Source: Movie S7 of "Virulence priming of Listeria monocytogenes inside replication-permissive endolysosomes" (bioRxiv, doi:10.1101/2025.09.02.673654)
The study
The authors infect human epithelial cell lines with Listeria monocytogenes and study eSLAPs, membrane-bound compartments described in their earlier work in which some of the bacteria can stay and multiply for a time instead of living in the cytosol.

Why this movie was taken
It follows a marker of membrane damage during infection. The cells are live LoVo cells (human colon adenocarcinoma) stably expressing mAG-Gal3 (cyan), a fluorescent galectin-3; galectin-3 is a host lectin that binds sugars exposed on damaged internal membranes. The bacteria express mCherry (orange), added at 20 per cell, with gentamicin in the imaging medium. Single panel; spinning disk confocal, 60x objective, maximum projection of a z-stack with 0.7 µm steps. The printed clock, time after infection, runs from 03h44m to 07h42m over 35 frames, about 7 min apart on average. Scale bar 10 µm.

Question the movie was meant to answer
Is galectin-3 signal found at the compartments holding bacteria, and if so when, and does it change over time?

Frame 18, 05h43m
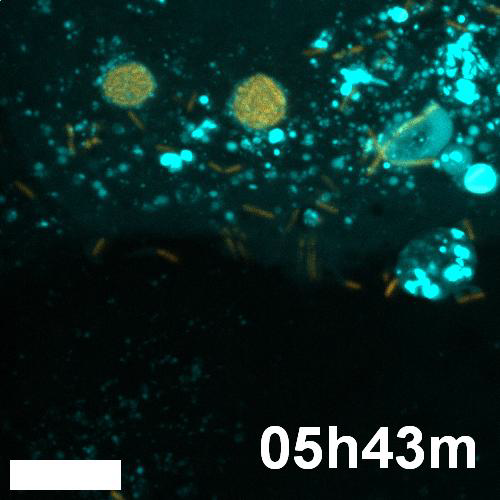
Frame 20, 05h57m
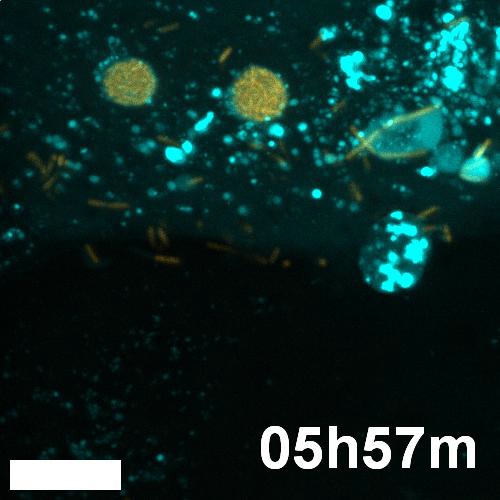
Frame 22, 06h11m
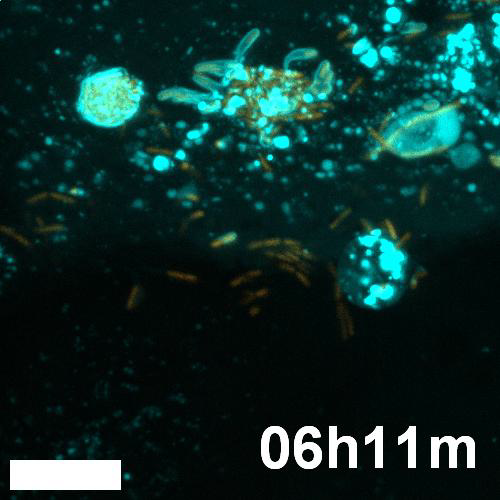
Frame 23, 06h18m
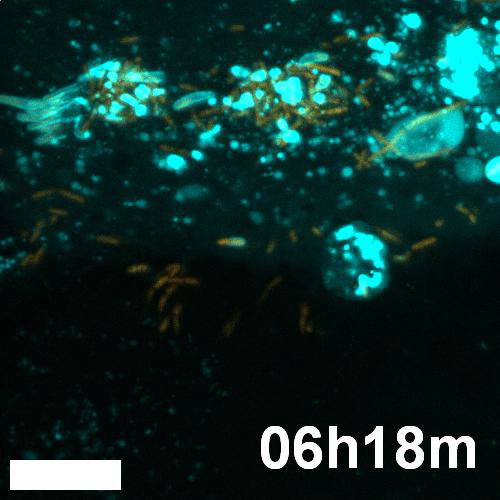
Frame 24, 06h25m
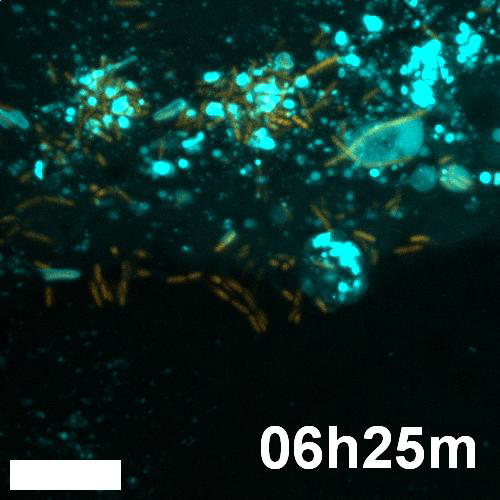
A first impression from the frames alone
Two separate large eSLAPs fail within the same 7-minute interval after more than two hours of stable growth. Seen: at 06h04m both compartments are round, packed with mCherry and only faintly edged by galectin-3. At 06h11m one is intensely labelled and the other has broken open; the first opens by 06h18m. Smaller compartments in the same cell failed earlier (05h15m, 05h36m), so size alone is not the trigger. Inference: a cell-wide change (repair capacity, calcium, pH, tension, plasma-membrane injury) or a signal from the first rupture may have tipped the second. Coincidence remains possible with one pair.

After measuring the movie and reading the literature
Paired Listeria compartments in one cell burst together
In 2 of 4 human cells that held two bacteria-filled compartments, both compartments broke within minutes of each other after more than two hours intact; in the other 2 they broke about 35 minutes and almost four hours apart, so a link between them is possible but untested.

The test that would settle this, rupture intervals of many same-cell pairs against shuffled pairs, could not be run on these movies. What can be counted is that 2 of 4 same-cell pairs failed within minutes and 2 of 4 did not.

Some Listeria multiply for hours inside eSLAPs before the membrane fails. In the main movie two large eSLAPs stayed round and only faintly edged by Gal3 until 06h04m. By 06h11m Gal3 in the left one had tripled (64 to 193) while it stayed round, and the right one had scattered; the left was open at 06h18m. Median Gal3 and sharpness elsewhere in the cell were unchanged, so this is not an imaging step. That both lie in one cell is inferred from continuous cytosolic Gal3 with no visible border.

Movie S14 repeats the timing with a different reporter and 2.5-min frames. Two eSLAPs in one actin-outlined cell stayed intact from 04h30m; one was permeated at 06h45m, the other at 06h47.5m. No bacterium was seen outside the first at 06h45m, which argues against a direct hit there.

Two pairs disagree. In Movie S8 one eSLAP flooded with Gal8 at 03h01m and its close neighbour lasted to about 06h50m. In Movie S9 the two were lost about 35 min apart, read by eye. Smaller compartments in the main cell also failed without tipping the large ones, and the group's 2020 paper describes a vacuole left whole when another in its cell broke. One rupture does not inevitably cause another.

Two of four within 7 min has a probability of 1-9% for independent failures under assumed spreads, and 3-18% if six pairs had been available. Among five failures in the main movie, some pair would share an interval 26% of the time. Movies are also chosen by authors. A shared clock is a real rival, since the S14 pair matched in size throughout; the main pair differed about 1.3-fold in volume, which fits it less well.

I put partial coupling at 40%, coincidence at 35%, a shared clock at 25%. Timing is seen; cause is untested, as calcium, pH and repair were not imaged.

Fig 2A pictures the main pair, and Fig 2B aligns each trace to its own rupture, hiding relative timing. The passages read do not mention it. Fig 6, which belongs to the S14 experiment, was not opened. Six searches found no such report.

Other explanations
1) Coincidence plus selection of movies, about 35%. For: only four pairs, 2 against; with 5 failures over 34 intervals some pair shares an interval 26% of the time and falls within one frame 62% of the time; authors pick movies that show events. Against: the finer S14 repeat. 2) Shared clock without signal (same entry time, growth, PrfA/PlcB build-up), about 25%. For: S14 areas match throughout (5.2/5.1 to 10.6/10.7 µm2); PlcB promotes eSLAP rupture. Against: L and R differ in size; S8 compartments of about equal starting size (3.7-4.1 µm2) failed almost 4 h apart. 3) Direct hit by bacteria or tubes from the first, a local form of coupling: in the main movie an R tube ends within about 2 µm of L at 06h11m (by eye), so it is possible there; in S14 no bacterium is seen outside the first at 06h45m. 4) One compartment with two lobes: the bodies look separate throughout, but a thin bridge cannot be excluded in a projection. 5) Imaging step: rejected by; light damage specific to eSLAPs not excluded.

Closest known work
PMC7580998 (opened, passages only) is nearest: same group, LoVo cells, eSLAPs lasting hours before breaking. It gives two vacuoles rupturing at 4h25 and 7h (same cell not stated) and, in S11A, a control vacuole in the same cell that did not rupture when another did: evidence against obligatory coupling. New here: two same-cell pairs that did fail within minutes, and that only 2 of 4 do. PMC7416114 (opened, passages): abrupt galectin entry when enterobacterial vacuoles break is the same; no pair timing in the passages read. Abstracts only: PMC7485983, PMC4868309 (nearby macropinosomes in Shigella escape), PMC13712727 (mycobacterial vacuole damage). Six searches gave no report of synchronous rupture of separate vacuoles in one cell.

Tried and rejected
Display, focus or gain step at frame 22: rejected. Any rupture tips any neighbour: rejected (S8, S9, earlier failures in the main cell). Strict size threshold: disfavoured by the L/R difference only. My earlier argument that size at failure varies more between cells than within pairs (about 9 to 27 µm2) is withdrawn as evidence, because the movies were segmented with different thresholds and microscope settings. Tracking of L failed at frames 16-17 and of R in frames 1-7 (merged with neighbours); not used. R's mask at frame 8 may also include a neighbour. S1-S6, S11 and S13 not opened.

